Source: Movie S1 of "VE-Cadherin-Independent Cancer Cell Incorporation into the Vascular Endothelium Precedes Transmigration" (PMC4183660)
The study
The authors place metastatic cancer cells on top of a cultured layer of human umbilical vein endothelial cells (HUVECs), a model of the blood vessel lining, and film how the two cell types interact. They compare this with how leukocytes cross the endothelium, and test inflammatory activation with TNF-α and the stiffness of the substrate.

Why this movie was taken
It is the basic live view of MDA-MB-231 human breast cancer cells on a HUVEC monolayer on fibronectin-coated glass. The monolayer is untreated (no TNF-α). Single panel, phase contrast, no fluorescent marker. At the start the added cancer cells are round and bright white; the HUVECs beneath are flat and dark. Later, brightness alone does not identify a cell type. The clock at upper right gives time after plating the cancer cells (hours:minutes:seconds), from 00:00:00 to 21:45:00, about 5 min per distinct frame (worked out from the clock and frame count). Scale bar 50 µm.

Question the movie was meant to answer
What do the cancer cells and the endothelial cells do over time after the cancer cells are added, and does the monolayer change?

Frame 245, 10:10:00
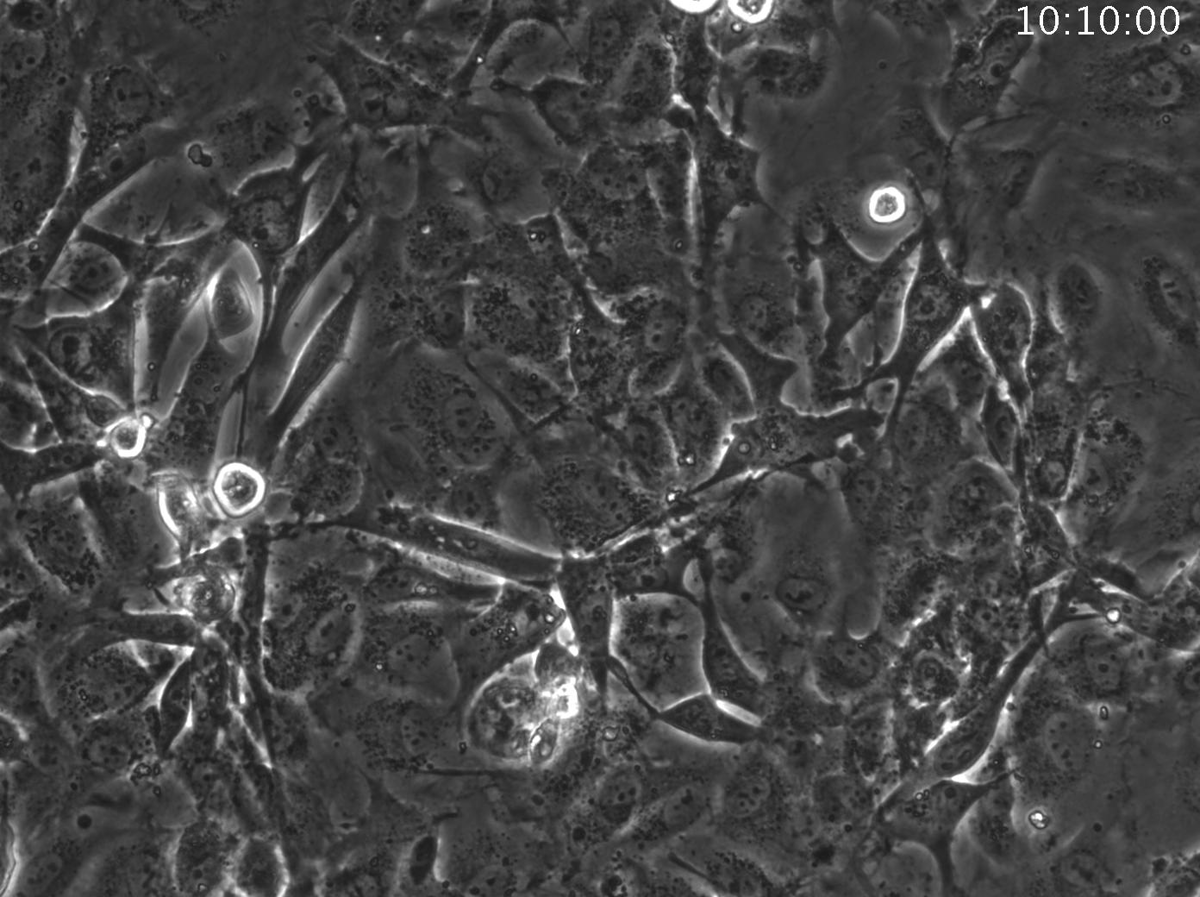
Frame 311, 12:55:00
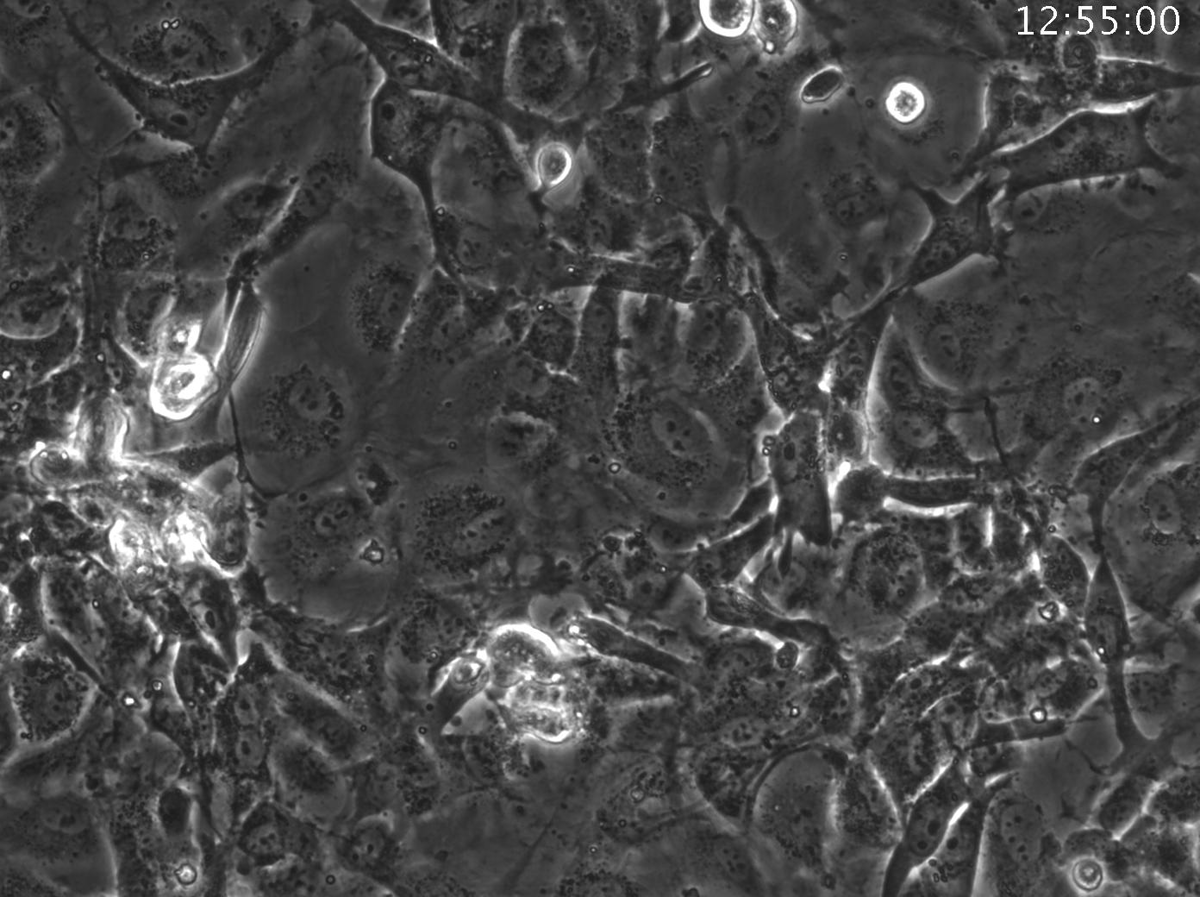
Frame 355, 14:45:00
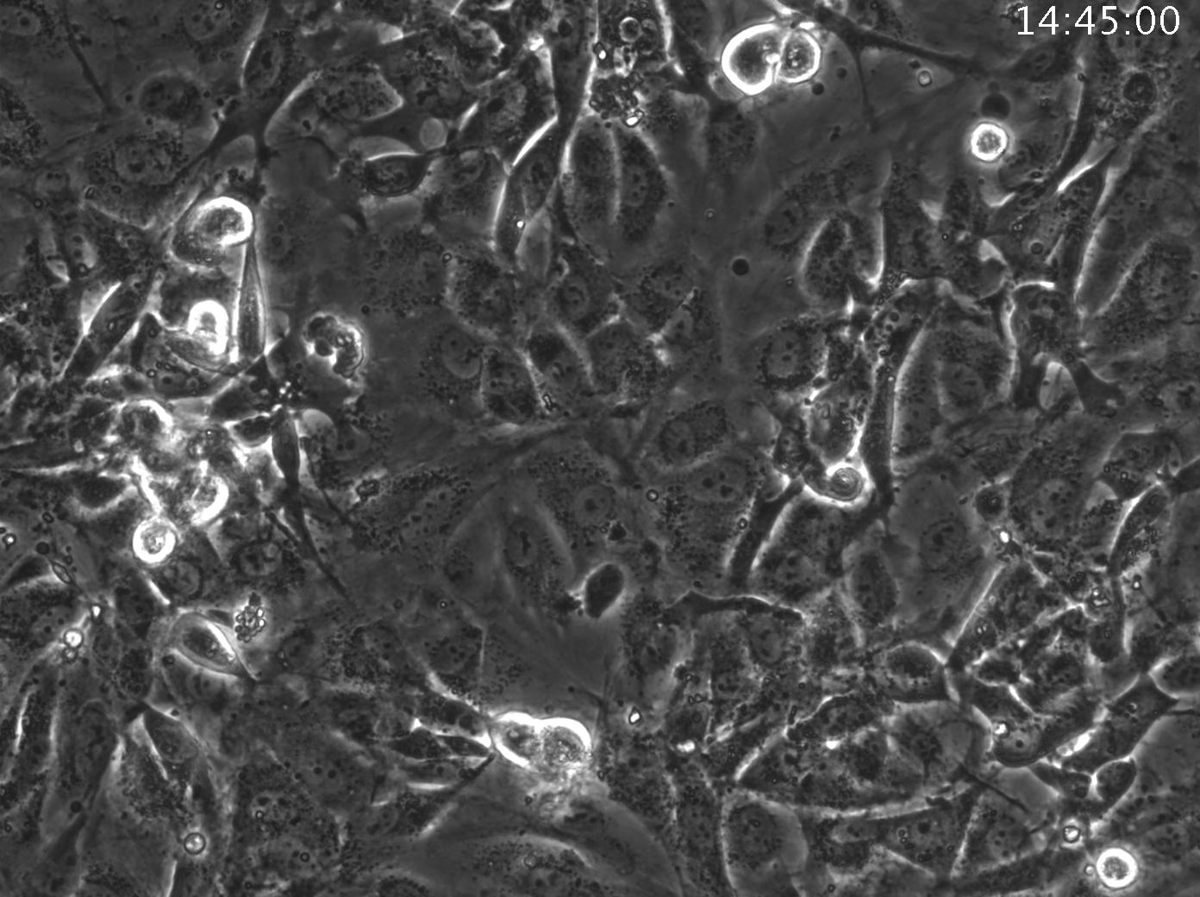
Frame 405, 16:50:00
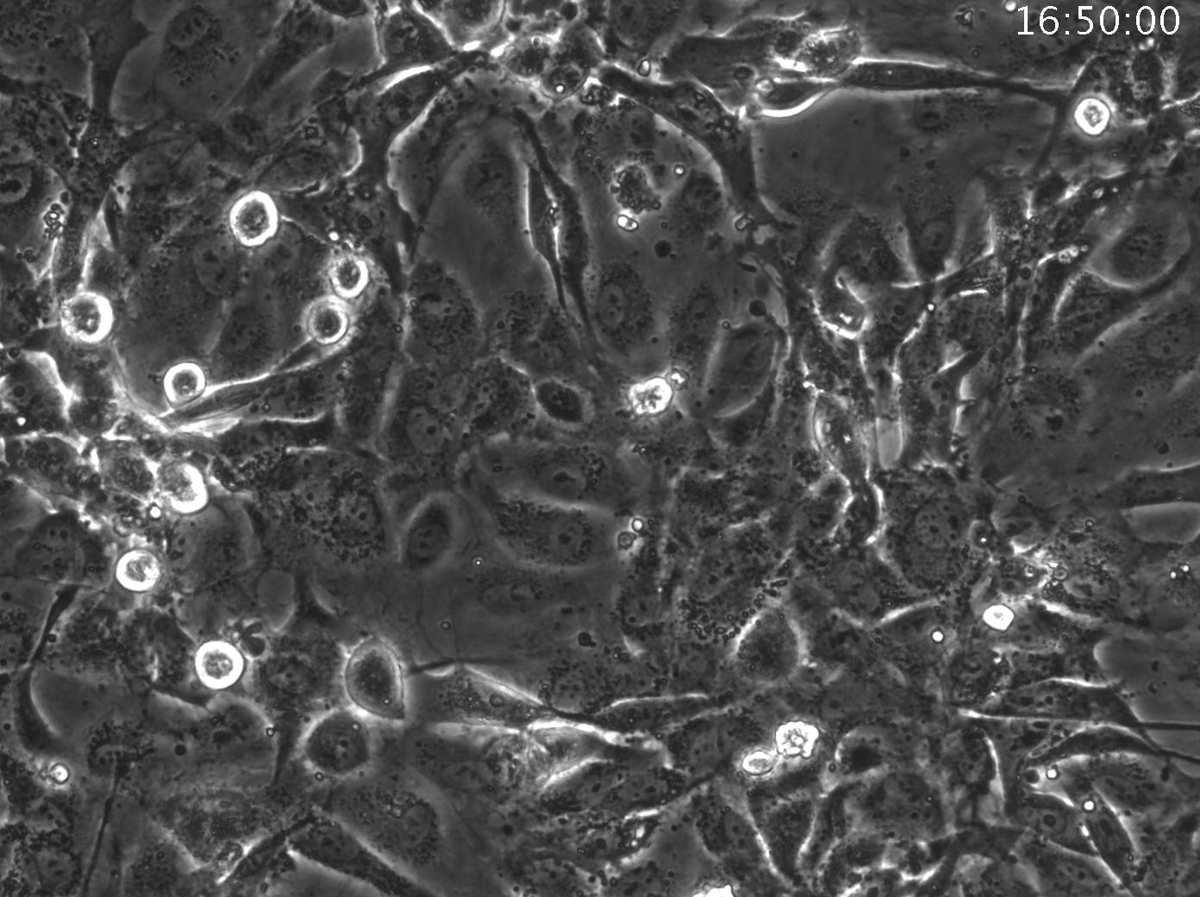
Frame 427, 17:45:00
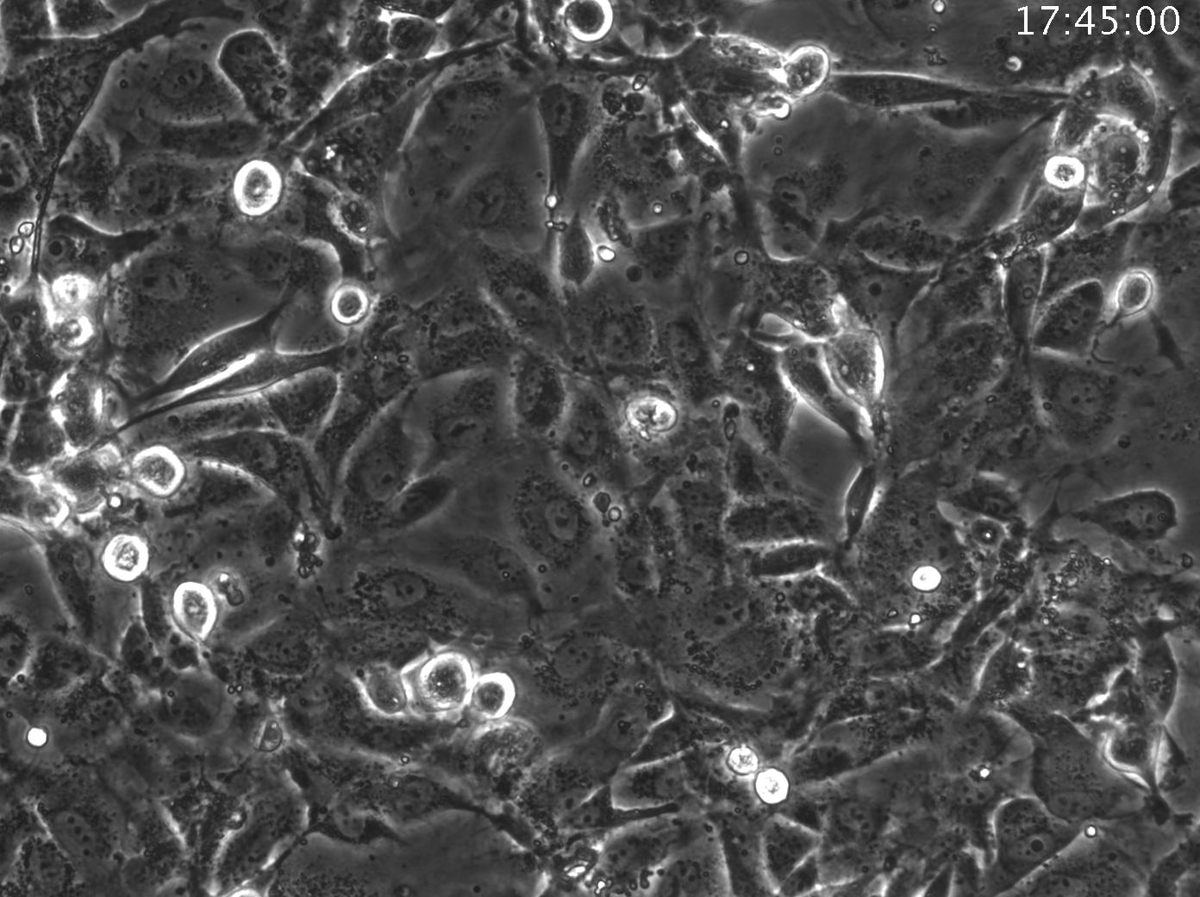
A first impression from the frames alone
Refractile round cells fall to a handful, then return while the sheet re-forms. Seen: about forty round cells at plating, a handful at 10-13 h, about ten at 18:35 and about a dozen at 21:45. Several return by contraction of flat or spindle cells, e.g. the parallel spindles at 17:45-18:35 and the lowest cell of the row at 20:05-21:15. Established: leukocytes usually cross and the endothelium reseals; a cancer cell that incorporates is not expected to come back out routinely. Inference: residence in the sheet may be reversible, with some cells expelled or released when HUVECs close ranks, similar to competition for substrate. Mitosis, death and cells entering the field are alternatives.

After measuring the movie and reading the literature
Some flattened cells round up again
After cancer cells are dropped onto a blood-vessel-lining sheet, round cells fall from about forty to one to four and then partly recover to about ten; some returns are flat cells dying abruptly, while four followed cells went from round to flat and back to round with no division seen, only one of them traceable to a cell round at time zero.

Three tests this claim needs could not be run: the movie has no cell label, no depth and no HUVEC-only control. The one labelled movie, S2, goes against reversal: its two or three in-focus cancer cells stay in the sheet to 22 h.

What is seen is a fall and partial return of bright round cells: about 40 detected at the start, 1-4 between 9 and 14.5 h, and 8-12 at 20-21.5 h. The detector misses clumped cells, and the rise survives normalisation for slow brightening.

The returns are mixed. Of 31 tracks viewed, 8 show blebbing; in the 5 seen at single-frame cadence a flat cell turns granular and bright within 5-10 min. These look like deaths, many probably endothelial, as the paper reports: about 25% of ECs detach, with unlabelled white cells at 16 h. About 7 cells return smoothly. The rest enter from an edge, were already round, or are unclear.

Mitosis is a poor account of the smooth cases. One flat cell that divides at f30-38 only becomes phase-grey and gives two daughters; no division was seen in the smooth returns.

Four cells were followed through round, flat, round. One is bright and round from the first frame, so presumably a plated cancer cell; it flattens at 0:42 and rounds up at about 2:13, seen in every frame. But it is small, is soon lost, and acts before the late rebound, so it shows that reversal can happen, not that it causes the rebound. The reader's 17:45 spindle had been round at f392-407, rounded again by 18:20, then spread. The upper lower-pair cell and the lowest cell of the row behave likewise, with less complete sampling. Two of the four end small and may be dying. The paper's own Fig. 1B cell did not come back as a bright round cell.

So re-rounding of 4 flattened cells is seen. Cancer identity of the late three, residence within the sheet, and any pushing by HUVECs are untested, and re-formation of the sheet was not measured.

The paper counts cells incorporated 'at any time' and its curves are cumulative to 15 h, so returns would not appear there; I found no mention of them. Figs 4-7 and S1-S4 were not opened as images. The nearest paper opened, on uveal melanoma, states that no cells moved back out. What is left as possibly new is narrow: four reversals in one unlabelled movie. Two-colour labels with confocal sections over 24 h would settle it.

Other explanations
1. Nearly all late round cells are detached or dying HUVECs (paper's reading). FOR: unlabelled white cells at 16 h in Fig. 2; 8 of 31 tracks bleb. AGAINST: about 7 smooth returns; Fig. 2 also seems to show DiI signal at some white cells (my reading). A smooth HUVEC detachment cannot be excluded without label. Whole explanation 0.3; a major part 0.9.
2. Mitotic rounding. AGAINST: a flat cell at f30-38 rounds only to phase-grey and gives two daughters; no division seen in the smooth cases, one of which stays round over 4 h. One control event only, and MDA-MB-231 mitosis was not identified. 0.05 as main cause.
3. Entry or movement. FOR: track 13 enters from the top; several tracks were already round. Contributes, 0.9; main cause 0.1.
4. Focus or brightness drift. AGAINST: the rise survives normalisation and shapes change. 0.02.
5. Flattening on top of the sheet, not incorporation. Cannot be excluded; 0.45 for the smooth cases.
6. Expulsion by HUVECs closing ranks. Untested; 0.1.

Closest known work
PMC4266671 (opened by keyword), nearest: uveal melanoma cells intercalate and flatten in dermal microvascular endothelium on hydrogel, to 12 h. Same: intercalation and later rounding. Differs: it states no cells moved back up and out, and they round up to migrate beneath. Left as possibly new: flattening followed by re-rounding in 4 cells of one unlabelled MDA-MB-231/HUVEC movie. 
PMC4183660 (source, opened): EC rounding, no reversal. 
PMC8199973 (opened by keyword): breast cancer incorporation into HUVECs; no reversal in the passages returned. 
PMC6102203 (opened by keyword): breast cancer cells leaving a HUVEC microvessel; no return in the passages returned. 
PMC7349681 (abstract only): extrusion from epithelia and endothelia, the known general kind. 
PMC5431940 (abstract only): viable detached MDA-MB-231 under drugs, no endothelium.

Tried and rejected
Mitosis as the main cause. Brightness drift. A new round cell at f112 that could not be traced to a plated cell. Several automatic 'reappearances' that had simply stayed round or moved. Re-rounding of the Fig. 1B cell: not seen, it thins and is lost by about f128. Reversal in Movie S2: not seen. Tracing the lower pair to time zero: lost in clutter at f244-290. Automatic links as proof of identity: gaps and swaps are common. The claim that about half of returns are deaths: withdrawn, because scoring is by eye and many tracks are unclear.

